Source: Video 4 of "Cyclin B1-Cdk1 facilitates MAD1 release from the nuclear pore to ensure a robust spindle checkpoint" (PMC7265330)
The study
The authors use human RPE1 cells with one allele of cyclin B1 tagged with Venus and one allele of MAD2 tagged with Ruby. They compare parental cells, which have normal MAD1, with clones carrying two point mutations in MAD1 (E53K/E56K) that stop it binding cyclin B1, and test what this binding does in mitosis.

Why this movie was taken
It is the parental control for the live imaging of chromosomes under partial inhibition of the kinase MPS1; a companion movie shows a mutant clone. Cells were given SiR-DNA, a live DNA dye, 3 h before filming, and 166 nM reversine, an MPS1 inhibitor, just before imaging. Widefield epifluorescence, one image every 2 min, 52 frames. Single greyscale panel; the caption does not name the channel, but it is most likely SiR-DNA. No clock is printed. Scale bar 5 µm.

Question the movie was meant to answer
How do the chromosomes of cells with normal MAD1 behave through mitosis when MPS1 is partly inhibited?

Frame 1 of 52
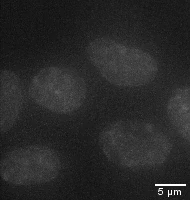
These human RPE1 cells are still in interphase, their DNA decondensed inside intact nuclei. The six nuclei in view, three of them reaching the field edge, are smooth ovals with mostly even signal, most likely SiR-DNA, and none contains separate condensed chromosomes. The nucleus cut by the right edge is the brightest and most speckled, and the lower right nucleus is somewhat mottled; either could be ordinary heterochromatin or very early condensation, and one frame cannot decide.

At mitotic entry, cyclin B1-Cdk1 drives chromosome condensation and nuclear envelope breakdown, and spindle microtubules then capture the kinetochores. From other work, MPS1 at unattached kinetochores phosphorylates KNL1, which recruits BUB1 and then MAD1-MAD2 (PMC5268738). MAD1-MAD2 converts further MAD2 into the form that inhibits CDC20, so APC/C cannot destroy securin and cyclin B1 until the chromosomes are attached. MPS1 also helps correct faulty attachments.

Reversine at 166 nM should weaken both functions without abolishing them. These parental cells can still bind cyclin B1 to MAD1, so the test is whether their remaining checkpoint activity holds anaphase back until every chromosome has aligned. Failure would appear as anaphase with unaligned chromosomes, lagging chromatids or micronuclei. The drug has only just been added, and no cell here has yet reached the stage where its effect on segregation could show.

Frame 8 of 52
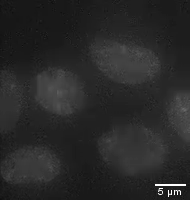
No cell has visibly entered mitosis in the roughly 14 min since the first frame: all six nuclei keep a nuclear outline, and none shows separate chromosomes. The nucleus left of centre is the one to watch. It has shortened along its long axis and become rounder, so its projected area has fallen by about 15%, while its DNA signal has risen by about a tenth. This could be early prophase, when rising cyclin B1-Cdk1 activity begins to drive condensin-dependent chromatin compaction while the envelope is still intact. The upper and lower left neighbours have not brightened, so continued dye uptake is a poor explanation, but nuclear rotation, rounding or a focus change could produce a similar picture. Video compression has also smeared the internal texture, so I would not call it condensation yet.

The lower right nucleus has shifted slightly and shows no sign of condensing, although the same smearing makes that weak evidence. With no kinetochores yet facing a spindle, partial MPS1 inhibition has not been tested on chromosome alignment or anaphase timing.

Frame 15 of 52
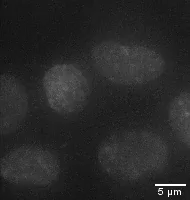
The nucleus left of centre is probably moving through late G2 or early prophase, and no cell has broken down its envelope by about 28 min. Its DNA signal has risen by roughly another fifth while its projected area has shrunk only slightly, leaving it about 20% smaller and 30% brighter than at the start. The upper and lower left neighbours have not brightened, which makes dye uptake or a field-wide focus change unlikely. Slow chromatin compaction would fit, although a nucleus that rounds up into a thicker shape would also look brighter in widefield. The fine grain now appears in all nuclei and the background, so it cannot be read as chromosome threads. The other nuclei remain interphase-like, with only small shifts in position.

If this is prophase, the cell is also preparing its checkpoint. From other work, interphase MAD1 is held at nuclear pores by TPR and must be freed to reach kinetochores, and cyclin B1-Cdk1 enters the nucleus shortly before envelope breakdown. A DNA dye reports neither step. Reversine could already be affecting MPS1 here, but its consequences for alignment and anaphase timing cannot yet be seen.

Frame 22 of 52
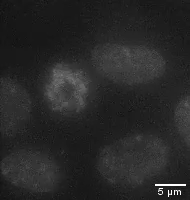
The cell left of centre has entered mitosis and is now in prometaphase, which supports the earlier reading of prophase. Its nucleus kept a rounded outline to about 36 min while the chromatin grew coarser. By about 38 min the edge had become ragged and the middle had begun to clear, so the envelope probably broke down in that 2-min step, although no envelope marker confirms it. By 42 min the condensed chromosomes form an irregular ring around a DNA-poor centre.

In other RPE1 work, chromosomes form such a ring around the nascent spindle, where their kinetochores meet many microtubules. That is the likely explanation here, with the spindle, unlabelled, filling the gap.

Unattached kinetochores should now be recruiting MAD1-MAD2, so the weakened MPS1 is being tested for the first time. The cell is only about 4–6 min past breakdown, with no metaphase plate and no anaphase. The neighbours remain in interphase.

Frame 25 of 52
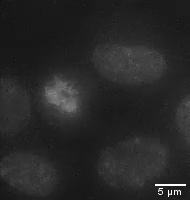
The prometaphase cell is gathering its chromosomes inward, as expected when kinetochores attach to spindle microtubules and congression begins. The ring shrinks a little by 44 min, then tightens most by 46 min. By 48 min it has gone from about 7 µm across to about 6 by 5 µm, its signal is denser, and the DNA-poor gap is small and off-centre.

Kinetochore motors and newly formed end-on attachments probably supply much of the pulling, while plus-end-directed chromokinesins push the arms toward the equator. Microtubules may not act alone: in RPE1 and U2OS cells a perinuclear actomyosin network contracts in the 10-15 min after envelope breakdown and pushes peripheral chromosomes inward (PMC13258745), which fits this timing, but neither actin nor microtubules are labelled. The mass is now longer along one axis, which could be an early plate seen obliquely. Cell rounding or spindle tilting could also narrow the ring in this widefield view.

No sister chromatids have separated 10-12 min after envelope breakdown. That is weak evidence for a working checkpoint: with MPS1 fully inhibited, half the cells of one human line were already furrowing 10 min after breakdown, and all within 20 min (PMC2858645). The next few minutes matter: alignment is incomplete. The neighbours remain in interphase.

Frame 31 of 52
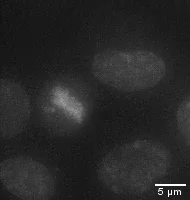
The mitotic cell has built a metaphase plate, but probably with at least one chromosome still outside it. A notch of the DNA-poor gap persisted to about 54 min; by 58 min the chromosomes formed a dense bar about 6.5 µm long and 3 µm wide. From 48 to 58 min the mass kept almost the same length and orientation while its width fell from about 5 to 3 µm. This fits a ring at the spindle equator that was seen obliquely and then turned edge-on, together with biorientation and congression; a DNA dye cannot separate the two. These lengths follow the printed bar, which may understate size: a 6.5 by 3 µm disc holds about 100 µm³, less than the roughly 140 µm³ of chromosomes measured in RPE1 metaphase (PMC11346515).

A small DNA mass appeared beside the ring at about 52 min. It stays faint and blurred, about 3 µm from the plate's midline on one side. Its gap from the plate's edge widens to nearly 2 µm at 58 min and narrows to about 1 µm at 60 min. It is probably an out-of-focus chromosome that has not congressed and now may be doing so. Weakened MPS1-dependent error correction could favour such stragglers, though they also occur without drug.

About 22-24 min after breakdown, the chromatids have not separated, later than the 20 min within which all fully MPS1-inhibited cells of one human line furrowed (PMC2858645). This is better evidence than before that residual MPS1 sustains checkpoint signalling, but anaphase timing relative to this chromosome will decide. The neighbours remain in interphase.

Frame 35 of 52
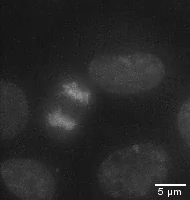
The mitotic cell has entered anaphase, so APC/C-CDC20 has presumably destroyed enough securin for separase to cut cohesin. The plate is slightly broader by 62 min (about 3.4 µm against 3.0), spreads to about 5 µm at 64 min, and two sister sets are distinct by 66 min. Onset was probably at 62-64 min, about 24-28 min after envelope breakdown, although plate tilting could explain some of the broadening. The sets move from roughly 3.5 to 5 µm apart between 66 and 68 min, probably through kinetochore-fibre shortening and spindle elongation, and each becomes more compact.

The suspected straggler can no longer be distinguished at 62 min. It had been closer to the plate at 60 min than at 58 min, and the plate at 62 min is blurred and broader mainly on the straggler's side, so it probably joined just before or as the sisters began to part; loss of focus remains possible. If it joined, residual MPS1 activity probably held anaphase until about the time the last visible chromosome arrived, but attachment itself is not seen.

No isolated lagging chromosome is visible at 68 min. Short projections and haze near the sets could be trailing arms; widefield blur could hide a small laggard. The neighbours remain in interphase.

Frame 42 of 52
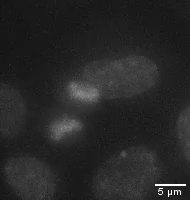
The two sister chromatid sets have finished most of their separation, and the cell has passed from late anaphase into probable telophase some 18-20 min after anaphase onset. They move from about 5 to 6 µm apart between 68 and 70 min, then slow to a near plateau of roughly 6.5 µm. Each set is smallest and brightest at about 72-74 min. The lower set turns from about 72-74 min and the upper one follows at about 80 min, so the two no longer lie parallel, probably because the spindle is disassembling and the daughters are re-spreading as they part. Cytokinesis itself is not visible with a DNA dye.

From about 76 min both sets spread and dim, and by 80-82 min their outlines are smoother, with the upper one clearly broader. Falling Cdk1 activity would allow decondensation and envelope reassembly, though rotation or defocus could contribute. Spreading alone does not date the envelope: in RPE1 cells, chromosome volume already rises in late anaphase, before the envelope is deposited (PMC11346515). The upper set now overlaps the neighbour's nucleus in projection.

No lagging chromosome, bridge or micronucleus is visible, so the haze at 68 min was probably trailing arms. Segregation looks grossly normal in this one cell, but a small chromosome-count error would not show.

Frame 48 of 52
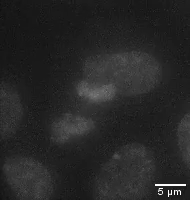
The two daughter cells are now rebuilding interphase nuclei. Over these 12 min both chromatin masses spread and dim gradually, the upper from about 5 to 6 µm long and the lower from about 5.5 to 7 µm. The lower one is fainter and softer-edged, so it may be slightly ahead or lie farther out of focus. The neighbours' nuclei do not dim comparably, which argues against bleaching. Decondensation as Cdk1 substrates are dephosphorylated, plus swelling by nuclear import through a resealed envelope, would explain this, but neither envelope nor import is labelled.

The upper nucleus curves, hollow on the side away from its sister. Telophase nuclei in other cells often indent around the old spindle pole, so that is probably the cause.

The nuclei stay about 7 µm apart with no DNA bridge or micronucleus visible between or beside them. The bright dot at the lower right nucleus's edge moves with that undivided cell, so it did not arise from this mitosis.

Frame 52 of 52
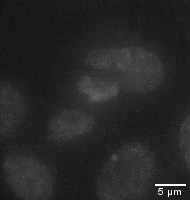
The two daughters continue into G1 about 40 min after anaphase onset, while the nucleus of the neighbouring undivided cell bends around the upper one. From about 96 min a cleft opens in that nucleus, and by 100–102 min it faces the upper daughter's hollow across a DNA-poor gap. Daughter cytoplasm, perhaps with its centrosome, could be pressing on the neighbour as it re-spreads, but neither is labelled and the neighbour's own cytoskeleton could cause the indentation.

The upper daughter nucleus dims and widens slightly but stays curved. The lower one is now a smooth, faint oval about 7.5 µm long, consistent with continued decondensation and nuclear growth, though defocus may contribute.

No micronucleus or bridge is visible by the end. This one parental cell took about 24-28 min from envelope breakdown to anaphase and segregated without visible gross error. Residual MPS1 activity therefore probably sufficed, with cyclin B1-MAD1 binding intact, but the straggler's unseen final step and possible chromosome-count errors limit that conclusion; the mutant comparison must test the binding's role.

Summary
After nuclear envelope breakdown, the spindle must attach every chromosome. Unattached kinetochores use MPS1 to recruit MAD1-MAD2, restraining APC/C until attachment is complete. Reversine weakens this restraint and error correction; only the DNA is seen here, most likely with SiR-DNA.

One of six cells divided. Over the first 28 min its nucleus shrank by about 20% in area and brightened by about 30% while its neighbours did not, and its envelope probably broke down at 36–38 min. The chromosomes formed a ring around a DNA-poor centre, presumably the spindle, which tightened by 48 min and left a notch until about 54 min, then an edge-on plate by 58 min. A small DNA mass, probably an unaligned chromosome, lay outside it from about 52 to at least 60 min. Sister sets began separating at 62–64 min, presumably after securin destruction freed separase, and reached roughly 6.5 µm apart by 82 min. They were most compact at 72–74 min, and by 102 min both had spread into separate daughter nuclei without a visible bridge or micronucleus. The other five cells stayed in interphase.

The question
The movie answers it partly. In this parental cell, chromosomes congressed into a plate and separated into two compact sets despite partial MPS1 inhibition, with anaphase about 24–28 min after envelope breakdown (frames 20–35). No isolated laggard, bridge or micronucleus was visible afterwards (frames 35–52). This is consistent with residual MPS1 activity being enough when MAD1 can bind cyclin B1.

The companion mutant cell (Video 5), imaged the same way, shows that such errors can be seen: it also gathered a stray chromosome into a plate and entered anaphase after a similar time, roughly 20–24 min, yet left DNA between the separating sets and then two small DNA bodies beside the daughters, probably micronuclei. In a reversine-treated parental cell with labelled MAD2 (Video 6), the last MAD2 focus was seen at 36 min and sisters had separated by 40 min, so parental kinetochores can still recruit MAD2 at this dose.

Two limits remain. The straggler is off the plate 2–4 min before anaphase (frame 31); it was closing in and probably joined by frame 32, but that step is not resolved. Each condition is one cell, without an undrugged DNA control, so the role of MAD1-cyclin B1 binding needs many cells of each genotype.

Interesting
1. The edge-on plate lasted only about 4–6 min before anaphase, with a probable straggler visible almost until then; the reversine-treated parental cell in Video 6 held a plate for some 16–18 min. The checkpoint may have been partly weakened here, although late arrival of that chromosome, plate tilt or ordinary variation could explain it. Confidence is low. Confocal stacks with a kinetochore marker and the cells' MAD2-Ruby, with and without reversine, would test it.

2. The neighbour's nucleus folded around the curved upper daughter nucleus between 96 and 102 min. The re-spreading daughter may press on it. The indentation is clear, the cause uncertain. Membrane, centrosome and lamin markers, with actomyosin or microtubule perturbation, could separate external pressure from the neighbour's own cytoskeleton.

3. The undivided lower right cell carries a compact DNA spot at its nuclear edge, followed from about 40 min to the end and so present before the other cell's anaphase. RPE1 cells are female, so it might be the inactive X; a nuclear bleb or older micronucleus is also possible. Confidence is low. XIST or H3K27me3 labelling with lamin staining would distinguish these.

4. The lengths given here may be too small. By the printed bars, the prophase nucleus is about 9 by 7 µm here but about 22 by 16 µm in the parental cell of Video 6, and the plate is too small for the 140 µm³ of chromosomes measured in RPE1 metaphase (PMC11346515). The bar may be mislabelled; times and relative changes are unaffected. The original pixel size would settle it.

